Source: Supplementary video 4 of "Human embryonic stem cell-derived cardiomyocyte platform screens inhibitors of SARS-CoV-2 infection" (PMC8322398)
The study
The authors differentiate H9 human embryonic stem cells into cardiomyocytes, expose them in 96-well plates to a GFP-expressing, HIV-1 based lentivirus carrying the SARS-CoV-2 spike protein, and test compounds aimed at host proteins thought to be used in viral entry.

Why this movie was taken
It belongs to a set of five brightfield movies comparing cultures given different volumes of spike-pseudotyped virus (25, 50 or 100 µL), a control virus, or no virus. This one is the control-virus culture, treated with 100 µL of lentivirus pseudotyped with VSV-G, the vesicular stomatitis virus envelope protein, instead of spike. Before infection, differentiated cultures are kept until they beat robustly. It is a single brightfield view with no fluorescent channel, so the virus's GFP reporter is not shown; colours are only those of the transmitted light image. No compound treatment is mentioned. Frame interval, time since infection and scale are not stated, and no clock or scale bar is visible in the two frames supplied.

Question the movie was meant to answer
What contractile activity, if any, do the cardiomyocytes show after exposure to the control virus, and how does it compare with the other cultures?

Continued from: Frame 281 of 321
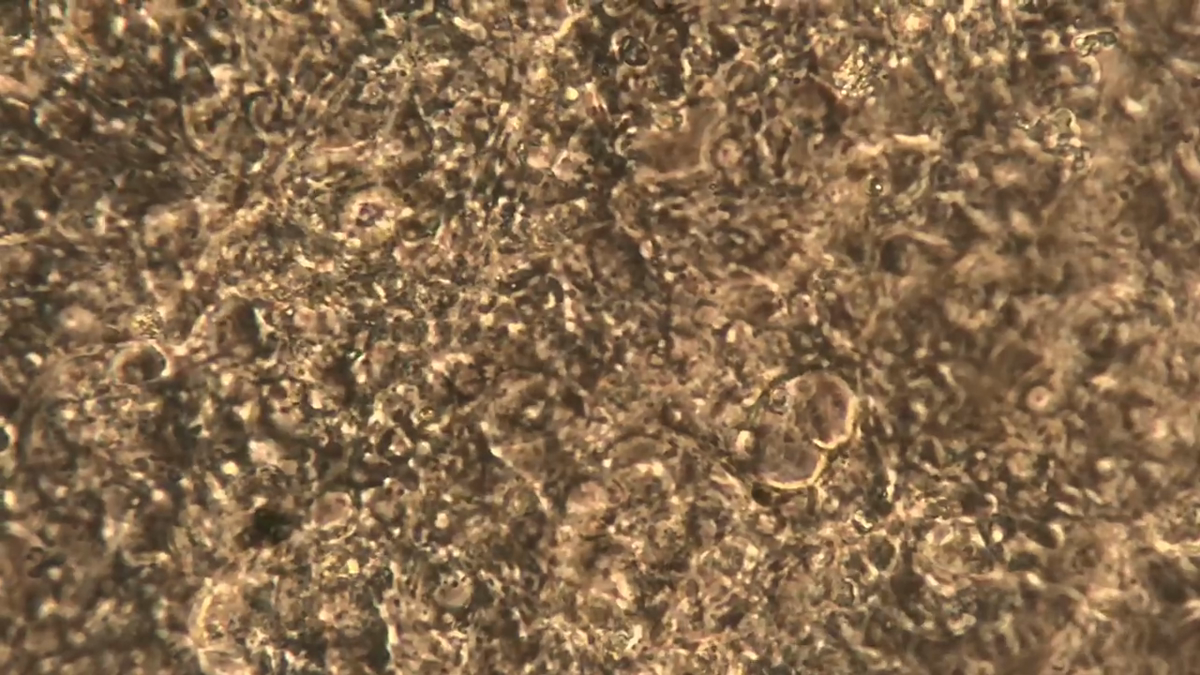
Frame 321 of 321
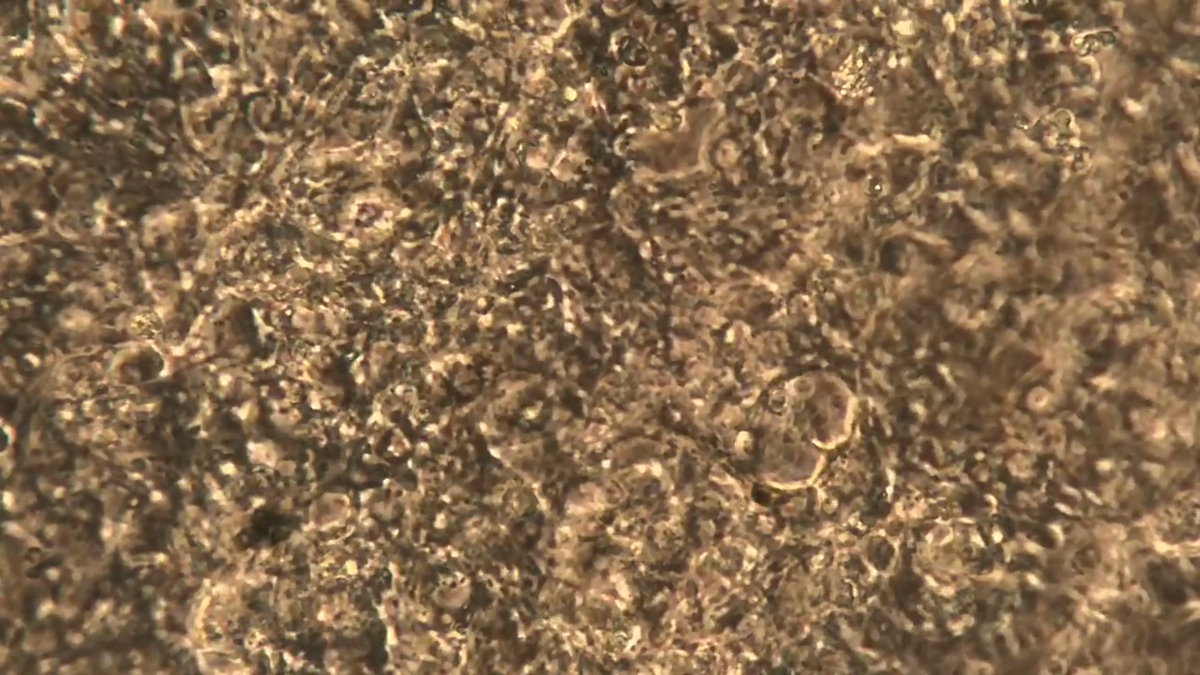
The heart-cell sheet ends the recording still beating, with four more contractions ten frames apart and as large as the earliest ones. In the last complete beat the rimmed body and its granule cluster jump to the margin side, come back over about four frames and rest. In the final frames almost the whole field shifts slightly together, which is more likely a disturbance of the stage than the next contraction.

The near-constant cycle and stroke suggest a stable pacemaker source, with calcium release and reuptake keeping up without fatigue. The stroke is largest at the left, about half as large or less at the lobed pair and slightest at the far right, where it also arrives a frame or more later. Patchy myocyte content, passive transmission or slower conduction could explain this. The sheet shows no new gaps or detachment, and the slight outward spread of resting positions is nearly equal in all directions, as focus drift would give.

Contractility therefore survives VSV-G exposure in this culture. Without the GFP channel, I cannot tell whether the beating cells were themselves transduced, and one culture cannot show whether strength or rate is altered.

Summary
The human heart muscle cells form a dense, continuous sheet that beats from the first frames to the last after exposure to VSV-G lentivirus. There are 32 contractions in 321 frames, one every ten frames, with interval variation of about 1% and no decline in size. In cardiomyocytes generally, spontaneous depolarisation opens calcium channels, released calcium drives sarcomere shortening, and reuptake allows relaxation; neither calcium nor voltage is visible here.

Each beat has the same form. The tissue moves quickly toward the upper left in about two frames, returns over about four and rests. The first such beat is already complete in frames 2–8. The fast outward stroke is probably contraction, because relaxation took longer than contraction in all 13 human stem-cell-derived cardiomyocytes timed in other work [PMC3984432]. The stroke spans most of the sheet: about a tenth of the rimmed body's width at the left, a little under half of that at the lobed pair, and least at the far right. Cell arrangement is preserved, without new gaps or obvious detachment.

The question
The control-virus culture shows sustained, regular, coordinated contraction, so VSV-G lentivirus at 100 µL does not abolish beating in this field.

All four companion movies also beat rhythmically: every 10.6 frames without virus, and every 9.4, 9.4 and 9.2 frames with 25, 50 and 100 µL of spike virus, against 10.0 here. Typical tissue excursion here is close to that with 100 µL of spike virus and about three times that in the no-virus field. None of the five has stopped, and the VSV-G culture does not look weaker than the untreated one. This is one field per condition, and the frame interval and scale are not stated. Excursion depends on where the field lies relative to the contracting cells, so the differences cannot be assigned to virus or dose. Infection is unseen, so persistence cannot be credited to transduced cells.

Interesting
First, at the peak of the stroke most of the visible tissue is pulled slightly apart, by just under 1%, and not drawn together. Much of the active shortening may therefore lie beyond the upper left of the view, with cells here partly passive. Tissue rising through focus could contribute, so I am unsure. Calcium imaging with troponin T staining, plus connexin 43, would separate beating from tugged cells.

Second, the horizontal movement at the far right lags the left by one to three frames, while the lobed pair moves in step with the left. This could be slow conduction into that edge or delayed elastic recoil. The lag is small and near the sampling limit; voltage imaging at a higher frame rate would test it.

Third, several refractile bodies move independently of the sheet. One beside the lobed pair slides away, fast at first and then slowing and fading; one at the lower left leaves the view by about frame 120; a round body at the left margin shifts and sharpens. They are probably loose debris or detached rounded cells nudged by beating or fluid. Viability and membrane dyes, with blebbistatin to stop contraction, would test this. Similar round bodies occur in the no-virus movie, so their presence is not a sign of infection.

